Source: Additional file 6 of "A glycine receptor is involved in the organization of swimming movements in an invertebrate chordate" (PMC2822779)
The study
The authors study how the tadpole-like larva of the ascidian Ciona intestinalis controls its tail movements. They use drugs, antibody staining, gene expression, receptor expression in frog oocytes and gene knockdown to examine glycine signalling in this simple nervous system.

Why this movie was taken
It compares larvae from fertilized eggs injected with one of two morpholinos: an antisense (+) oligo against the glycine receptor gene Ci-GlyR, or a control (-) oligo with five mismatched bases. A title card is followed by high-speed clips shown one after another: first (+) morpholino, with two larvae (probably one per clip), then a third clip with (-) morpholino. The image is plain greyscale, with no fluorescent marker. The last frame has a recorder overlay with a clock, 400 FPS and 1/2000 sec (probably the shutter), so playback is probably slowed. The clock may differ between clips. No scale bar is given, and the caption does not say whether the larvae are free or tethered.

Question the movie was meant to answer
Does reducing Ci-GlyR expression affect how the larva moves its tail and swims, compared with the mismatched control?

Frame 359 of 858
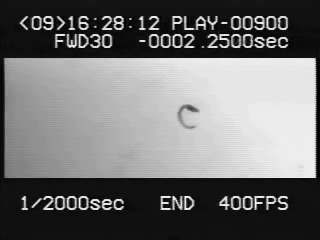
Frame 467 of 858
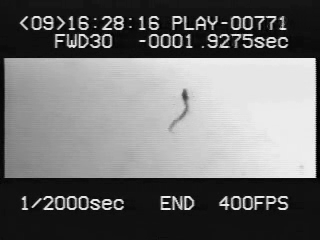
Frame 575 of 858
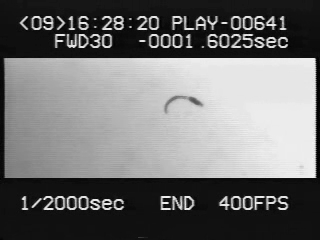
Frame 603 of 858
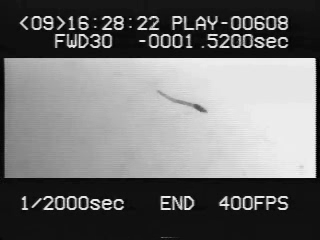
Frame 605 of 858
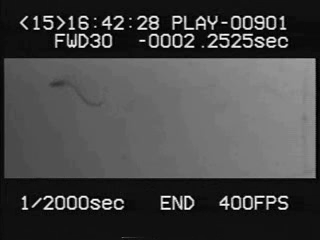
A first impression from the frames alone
The counter-stroke fades over successive cycles and then drops out. Seen: reversed bends lessen from about 70-80 degrees to about 40 degrees, and then the last C follows its predecessor without a reversal. Inference: alternation seems to run down within half a second instead of being uniformly poor. Scarce receptors might be desensitised or chloride-loaded by repeated activation, or the dominant side might escape progressively. A voluntary change of behaviour or a gradual roll out of plane could look similar.

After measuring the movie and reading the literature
Knockdown tadpole's weaker stroke shrinks, then is skipped
In one filmed swim of one sea-squirt tadpole labelled as lacking a glycine receptor, the weaker side's tail bend stayed level for three beats, shrank over two and was then missed once, while the stronger side kept its size and roughly its timing.

The tests that would decide this finding could not be run: counter-stroke size from bout onset in several morphants, and recordings of the weak side. The movie holds one usable bout of one larva, and bout onset is not filmed.

A Ciona larva swims by bending its tail left and right in turn, and glycine is thought to hold one side quiet while the other contracts. In the second larva, a morphant by clip order, the first reader saw the counter-stroke shrink and disappear.

The pixels agree. Reversed bends are 130, 116, 118, 88, 65 and 0 degrees, while the main C stays between 186 and 248 degrees without a trend. The course is three level strokes, two smaller ones and one skip. The decline is unlikely by chance with the skip included (exact p 0.017) but not on the five visible strokes alone (p 0.083).

Timing changed my own reading. C peaks across the skip are only 78 ms apart, which suggested that the strong side fired early. But the previous C is a plateau; measured at onset, the interval is 114 ms, within the earlier range of 102-120 ms. During the gap the tail waits near 130 degrees. The simpler picture is that the strong side keeps time and the pull from the other side does not come. That the weak side's motor output failed, and that missing receptors caused it, is inference.

Several measurements weaken the case. Projected body length at counter-strokes falls by about 10%, the larva seems to tilt after frame 585, and a rolling control shows an apparent weak stroke. Roll alone should also flatten the main bend, which does not fall. One control trace shrinks on one side at bout end. Receptor desensitisation is poorly supported: oocyte currents decay over seconds and the first three strokes are level.

It does not repeat: in 1 of 1 other morphant both bends tend down and the tail is often end-on. It is absent in 1 of 1 mismatch clip, where neither side declines.

The paper already reports unilateral flicks and side-switching, and Figure 6A plots one side falling silent. The remaining detail is the course of a single lapse after five alternations. Related Xenopus and lamprey work shows rhythms changing when reciprocal inhibition is lost, in other time courses.

Verdict: real in one bout, mechanism untested, best filed as a detail of a known phenotype.

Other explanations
1. Progressive escape, with the dominant side re-firing early: about 10%. For: stroke 4 is cut short (dwell 27 ms) and main intervals shorten from 120 to 102 ms. Against: stroke 5 has normal dwell (35 ms) but is weaker, and the C after the skip is not early (114 ms). I first favoured this; the onset timing argues against it.
2. Roll or tilt out of plane as the main cause: about 10%. For: a rolling control shows an apparent weak stroke; projected length at counter-strokes falls from 53.9 to 48.3 px; tilt after about frame 585. Against: roll should also flatten the main bend, which does not fall; frames 573-581 look in plane.
3. Ordinary end-of-bout decline or change of behaviour: about 9%. For: Fig. 2B control shrinks on one side at bout end while the other holds. Against: that control slows as it ends; this larva does not slow before the skip. The clip ends too soon to exclude it.
4. Use-dependent desensitisation or chloride loading of scarce receptors: about 5%. For: Ci-GlyR currents decay during glycine in oocytes. Against: that takes seconds, and the first three strokes are nearly level. The needed test, glycine currents during trains, cannot be run here.
5. Tracing error: about 1%. The overlay follows the tail and the fall is visible in the raw montage.

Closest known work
Nearest: PMC2822779 (source, opened): same animal, knockdown and movie; reports broken alternation, independent rhythm on each side and, in Fig. 6A, one side falling silent. Left as new: the stroke-by-stroke course of one lapse (level, smaller, skipped) with the other side's size and timing kept.
PMC3542422 (opened, passages): Xenopus tadpoles; silencing one side quickly stops the other through depressed reciprocal inhibition. Differs: here the dominant side continues.
PMC5705556 (opened, passages): lamprey midline lesions; some episodes start one-sided and become alternating, the reverse order.
PMC4925712 (opened, passages): zebrafish GlyR and GlyT1 mutants with defective swimming; no one-sided fade in passages read.
PMC9880257 (opened, passages): Ciona unilateral early tail flicks before alternate swimming matures; not knockdown.
Ten searches (titles and abstracts of open papers only) found no stroke-by-stroke fade in ascidian GlyR knockdown.

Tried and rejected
Early re-firing of the dominant side was my first explanation, from C peaks 78 ms apart; measuring onsets gave 114 ms, so it was withdrawn. A first p value of 0.005 was a t approximation; the exact value is 0.017, and 0.083 without the skipped stroke. Peak swing speed is similar for all five strokes (7.1-7.7 deg/ms), but this partly measures unbending from the C and does not separate truncation from weakness. First tracing of clips 1 and 3 failed because of captions and low contrast and was redone. Tethered control head tracking gave too few clean strokes. Pure roll rejected because the main bend does not shrink.

